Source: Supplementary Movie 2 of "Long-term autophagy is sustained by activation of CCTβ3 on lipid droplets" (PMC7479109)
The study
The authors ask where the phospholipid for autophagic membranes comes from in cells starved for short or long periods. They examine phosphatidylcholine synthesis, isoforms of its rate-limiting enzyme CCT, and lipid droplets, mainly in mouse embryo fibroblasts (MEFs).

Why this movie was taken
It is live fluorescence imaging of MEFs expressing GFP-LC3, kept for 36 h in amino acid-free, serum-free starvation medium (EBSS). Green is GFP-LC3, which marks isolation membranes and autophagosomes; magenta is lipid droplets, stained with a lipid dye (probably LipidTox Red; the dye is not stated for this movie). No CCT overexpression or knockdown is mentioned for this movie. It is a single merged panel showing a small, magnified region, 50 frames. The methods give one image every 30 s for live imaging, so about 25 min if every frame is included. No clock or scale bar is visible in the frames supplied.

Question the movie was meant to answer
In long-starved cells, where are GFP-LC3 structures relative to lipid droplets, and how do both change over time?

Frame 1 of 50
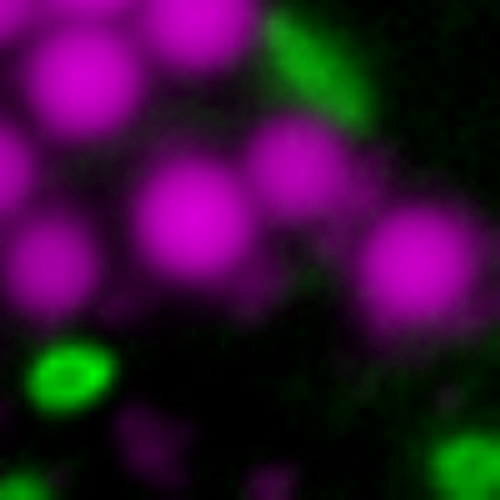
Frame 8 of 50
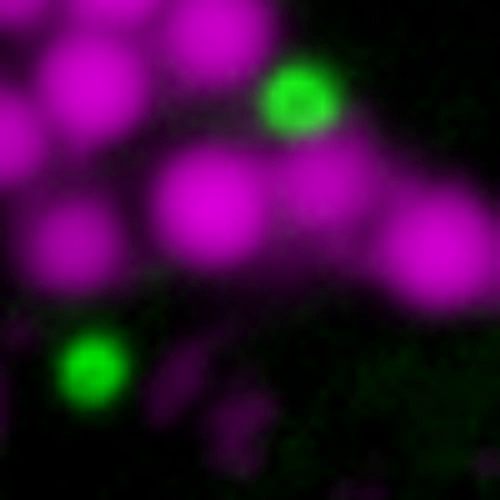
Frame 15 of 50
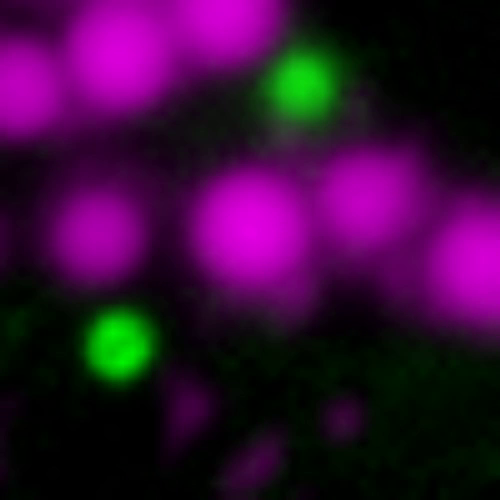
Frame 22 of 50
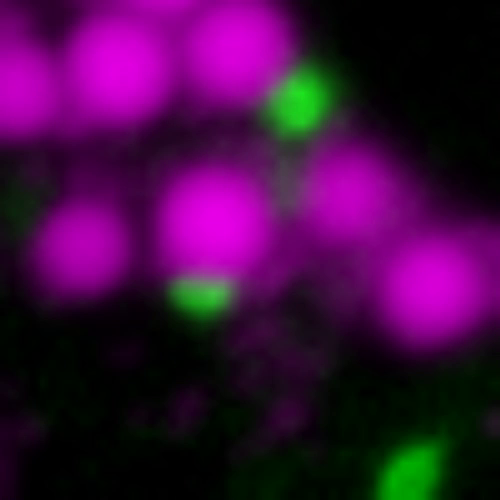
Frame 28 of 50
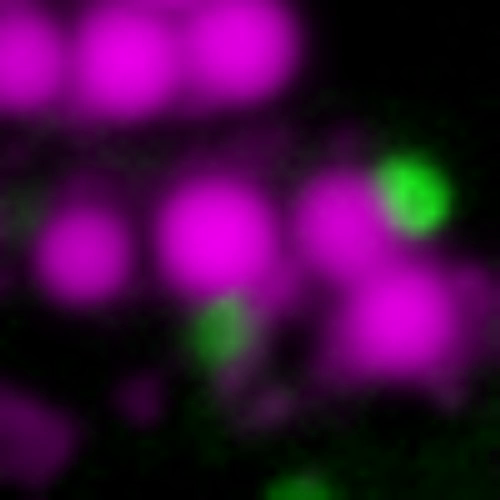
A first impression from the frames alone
An elongated GFP-LC3 sheet folds into a droplet cleft and becomes a sphere in about 2 min or less. Seen: a long flat profile lies at the cluster edge in frame 1, bends in frame 2, and sends a hooked arm between droplets in frame 3. By frame 5 a compact bright body occupies the niche, with a rim by frame 8. The notes report roughly constant total GFP-LC3. Established: a disc-like phagophore can curl into a double-membraned sphere with little added area. Inference: this is a late shape change and probable closure in a droplet niche, perhaps guided by droplet surfaces. A new body replacing a sheet that left focus is possible.

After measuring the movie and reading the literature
A flat autophagy membrane abruptly rounds up near droplets
In a starved mouse cell, one long autophagy membrane beside fat droplets bends and then, between two consecutive images, becomes a compact ball with roughly the same amount of marker, which looks like the known sheet-to-sphere step of autophagosome formation.

An autophagosome begins as a flattened membrane, the phagophore, which bends into a cup and closes. The first reader thought one such fold was caught beside lipid droplets. Three parts of that reading cannot be tested here: closure (no reporter), guidance by droplets (no droplet-free comparison), and strict identity (one optical plane). What follows concerns one body in this movie and one in another.

In frame 1 the GFP-LC3 body is a long profile; in frame 2 it is bent or triangular; in frame 3 a hooked arm enters the gap between droplets; in frame 4 it is compact. Aspect ratio goes 2.46, 1.53, 2.52, 1.40, 1.18, then about 1.1, and peak brightness rises from 128 to 207 at the collapse. Total signal later is 1.0-1.1 times that before. That figure is loose: frame 2 dips by 15-25%, and the already round body also drops by about a quarter in frames 17-21. At the collapse the centroid moves 4 px and 71% of the new core lies inside the old profile, though earlier steps are 23 and 39 px. Sheet and sphere are not seen together. A swap from another plane is unlikely, not excluded. A shallow central dip follows; it does not prove closure.

Timing needs correcting. Fig. 6e is marked 2 min per panel and its panels match every second movie frame by eye, which implies 1 min per frame, against 30 s in Methods. The collapse took at most 1 min; frames 1 to 5 span about 4 min rather than 2.

Of four other movies, one repeats it, in one body. In Movie 3 a cup on a CCTb3-positive droplet lengthens, then is round in frame 26, with signal 490k then 550k, after 585k earlier. The authors print this in Supp. Fig. 6B, captioned formation and elongation. Fig. 6e arrows another body, which shows no long stage.

Sheet-to-sphere bending is established in starved MEFs, live and in models; PMC7479497 is nearest. Extended 'fingers' closing into a 'fist' are also published. Stages of tens of seconds to a minute accommodate the speed. Near-constant signal differs from the published 1.8-fold average area gain, but two hand-picked single-plane bodies, one with a cup stage, cannot establish a departure.

My conclusion: the shape change is real in this body and is best read, by inference, as one phagophore rounding up. It is ordinary in kind, partly displayed by the paper, and of modest interest. Disc versus tube, closure and droplet guidance remain open.

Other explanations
1. Sheet left focus and a separate autophagosome arrived: about 7%. For: one plane; a neighbour has a similar total (about 770k vs about 880k); frame 2 dips. Against: intermediate shapes, 4 px step, 71% overlap, no coexistence. Would need 3D tracking to exclude.
2. Rigid disc turning to another view: about 4%. Against: bending in frames 2-3 is not rigid; projected area halves while peak rises about 60%, and the round form persists.
3. LC3-positive lysosomal tubule retracting or rounding: about 4%. For: such tubules exist (established knowledge). Against: no parent body seen; weak rim after. No lysosome marker, so untested.
4. Bleaching, saturation, drift or splice: under 2%. Control stable over frames 1-13, no saturation in sampled frames, droplet shifts under 3 px, no identical consecutive frames.
Sub-variant of the best explanation: a tube or 'finger' contracting rather than a disc curling, about 35%. For: Movie 3 looks tubular; finger-to-fist is published. Against: broad triangular profile in frame 2. Widths are near the blur limit, so undecided.

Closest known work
Nearest: PMC7479497 (opened): starved MEFs, live LC3 and ATG2A, disc -> cup -> sphere tracked and modelled. Same: sheet rounding to sphere, cell type, size. Differs: bend begins at about 0.6 of final area, closed area about 1.8 times maximum disc area, cups said to last several minutes; here signal ratio about 1.0-1.1 with about 25% uncertainty.
PMC10762205 (opened): phagophore shapes in MEFs by 3D EM and live GFP-LC3; stages stable for tens of seconds to a minute, which fits the timing here.
PMC11135841 (opened): finger-like phagophores close into a smaller 'fist', live SIM. Same: extended form collapses. Differs: recycling-endosome attachment and ESCRT tests.
PMC10511054 (opened): 3D-CLEM, phagophores near ER; droplets too rare to analyse.
PMC12013414 (opened): blocked closure; no equivalent fold in passages read.
PMC6054611 (abstract only): HaloTag-LC3 closure assay.
Left as new: only the setting, a long LC3 profile rounding next to droplets after 36 h starvation, in one body.

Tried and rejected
Droplet guidance: no droplet-free comparison could be made; elongated LC3 bodies occur in U2OS movies where droplets are not marked. Equal total as proof of identity: insufficient, a neighbour is similar. Width to separate disc from tube: 54, 42, 44 px, undecided. 'No cup stage' as a general feature: rejected, Movie 3 has one. Searches for droplet-guided bending of phagophores gave no matching report among the results; a limited search. Numerical panel matching failed because figure files are not in the sandbox, so matching is visual. Movie 3 totals use a fixed threshold without background subtraction, and a faint small body lies beside its sphere in frames 27-31, so a little membrane may have been left out. Not done: systematic tracking of long-to-round events in Movies 4 and 5, and measurement of the authors' arrowed body.

